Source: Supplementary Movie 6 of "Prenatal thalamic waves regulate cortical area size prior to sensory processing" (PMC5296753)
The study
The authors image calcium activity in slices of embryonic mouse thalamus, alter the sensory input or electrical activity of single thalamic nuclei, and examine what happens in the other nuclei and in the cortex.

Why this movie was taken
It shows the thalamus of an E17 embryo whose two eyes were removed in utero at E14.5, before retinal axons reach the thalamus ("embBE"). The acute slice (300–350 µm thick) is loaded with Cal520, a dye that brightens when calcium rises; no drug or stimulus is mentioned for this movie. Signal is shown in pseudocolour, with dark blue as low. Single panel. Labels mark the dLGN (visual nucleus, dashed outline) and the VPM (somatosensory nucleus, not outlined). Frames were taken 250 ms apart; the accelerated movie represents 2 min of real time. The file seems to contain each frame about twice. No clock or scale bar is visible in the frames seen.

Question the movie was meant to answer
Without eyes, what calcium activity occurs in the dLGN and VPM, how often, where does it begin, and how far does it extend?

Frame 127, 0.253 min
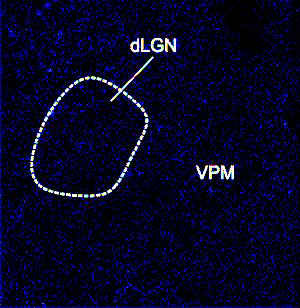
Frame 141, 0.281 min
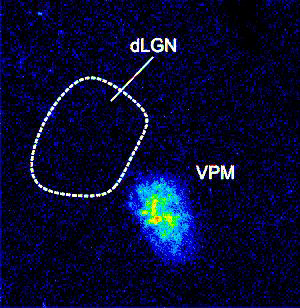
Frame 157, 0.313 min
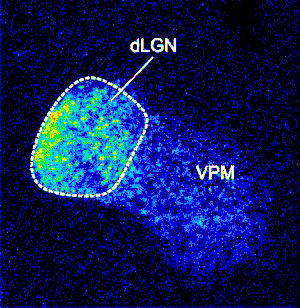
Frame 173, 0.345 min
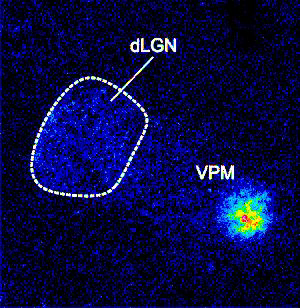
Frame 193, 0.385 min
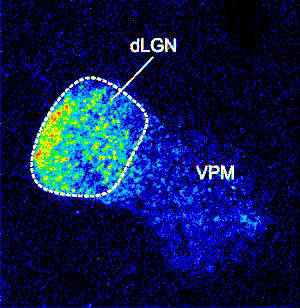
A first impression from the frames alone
Every burst starts on the VPM side; the dLGN without retinal axons follows but never leads. Frames show five bursts starting on the VPM side (about 0.140, 0.277, 0.341, 0.846 and 1.287 min). Four then fill nearly the whole dLGN, and none starts inside it, although dLGN cells can fire again about 4.5 s after a wave and have pauses of about 30 s in which to do so. My earlier summary records a control E16.5 dLGN starting a wave. Inference: dLGN neurons that developed without retinal axons may keep their ability to be recruited but have lower intrinsic drive, so that somatosensory activity sets the timing of visual-nucleus firing. Five events are few, and a rare dLGN start could have been missed.

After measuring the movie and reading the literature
Eyeless visual nucleus follows touch nucleus, as usual
In this one slice from an embryo without eyes, all five calcium events began in the touch nucleus and four spread to the visual nucleus, but most waves start there in embryos with eyes too, so five events do not show that the visual nucleus has lost the ability to start one.

What cannot be tested comes first: whether losing the eyes changes where waves start needs origin counts from several embBE slices and E17 controls. Only one embBE movie exists, so this claim has no test here.

The observation is right. In this E17 slice from an embryo that lost both eyes at E14.5, 5 of 5 events in the VPM-dLGN field are first seen in VPM, 46-134 px outside the dLGN outline. The first stays a small VPM burst. The other four sweep into the dLGN about 0.75-1.25 s later and cover 96-97% of it. None starts in the dLGN. Across 326 quiet frames the dLGN never neared the detection threshold, while copies of the small VPM burst pasted there were always found, even at 30% amplitude. A start hidden under the decaying signal at the third event cannot be fully excluded, but the front is seen crossing inward.

The interpretation does not follow. In E16.5 embryos with eyes, the paper reports about 80% of dLGN-VPM waves beginning in VPM, and one plotted slice had no dLGN start (Fig 3b); I count about 8 of 40 plotted origins in the dLGN (Fig 3c). With a 20% share, four waves would all start in VPM 41% of the time and five events 33%. 0/4 or 0/5 against 8/40 gives P=1.0 and 0.57. The data allow a dLGN share up to 45-53%.

Among movies from embryos with eyes, 2 of 3 show VPM first: control Movie 2 and the one wave entering the dLGN in MGvKir Movie 5. Control Movie 1 starts in the dLGN, which goes against a universal rule but was shown to illustrate that direction.

Two points weaken the claim further. The clip is 2 min from a protocol of 3,000-frame recordings, is busy against a reported mean of 0.29 waves per min, and is captioned as VPM to dLGN waves, so selection is plausible (inference). The paper also reports more VPM waves in embBE (Fig 4e,f), which would lower the dLGN share with dLGN drive unchanged (inference).

Against my reading: 0 of 5 points the proposed way, no small dLGN bursts were seen, controls are E16.5 rather than E17, and waves in a slice may not be independent.

The source paper (PMC5296753, opened) already names this direction for this movie and reports the VPM bias in controls. What remains is an uncounted origin share in embBE. A true reduction stands at about 8%. Resting potential, excitability and any other mechanism are untested.

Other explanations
The rivals overlap, so their likelihoods do not sum to 1. (1) Lower intrinsic drive of dLGN neurons without retinal axons: about 10%. For: 0 of 5 starts, and no small bursts in the dLGN in 326 quiet frames while VPM has one. Against: 0 of 5 is expected by chance from controls; in 4 of 4 waves recruitment is nearly complete; excitability was not measured. (2) More VPM starts rather than fewer dLGN starts: about 30% as a contributor. For: the paper reports VPM wave rate 0.29 against 0.16 per min in embBE, with VPM-restricted waves (Fig 4e,f); that would lower the dLGN share without a dLGN defect. Against: 4 of 4 propagating waves here do reach the dLGN, and origins of the extra waves relative to dLGN are not counted. (3) Clip selection: about 40% as a contributor. For: protocol recordings are 3,000 frames; the clip has 4-5 events in 2 min against a mean of 0.29 per min, and its legend describes VPM to dLGN waves. Against: how the clip was chosen is not stated. (4) Missed dLGN start: under 5%. For: 250 ms sampling, display floor, residual signal at the third onset. Against: in 4 of 4 waves the front crosses the border inward; implanted bursts were always detected. (5) Splicing or drawing artefact: under 3%. Against: decays are smooth. For: one untraced change near frames 265-295 outside the two nuclei.

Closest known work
PMC5296753 (opened; source) is nearest: same preparation and condition, VPM-biased origin in controls, and this very movie described as VPM to dLGN. What is left beyond it is only the count, 0 of 5 dLGN starts in one embBE clip. PMC13277502 (opened in passages): uses embBE and thalamic Kir mice and restates that embryonic thalamic activity arises independently of peripheral input; concerns interneurons, and the passages read give no wave origin in embBE. PMC8143019 (search listing only, not opened): tests retinal dependence of developing visual thalamocortical activity up to eye-opening; not embryonic waves. The searches returned no other embryonic thalamic wave paper, so absence in print is not established.

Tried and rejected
First two colour-to-intensity mappings mishandled dark noise pixels and gave false onsets and an inverted VPM trace; replaced in a check. First territory share returned 0 because the dotted outline split the region; fixed in a check. Movie 5 automatic onsets (threshold 150) missed faint VPM bursts and gave VPM and dLGN the same onset frame 51; viewing shows VPM active from frame 41. Not possible: embBE origin counts, E17 control counts, excitability, a cut between nuclei.

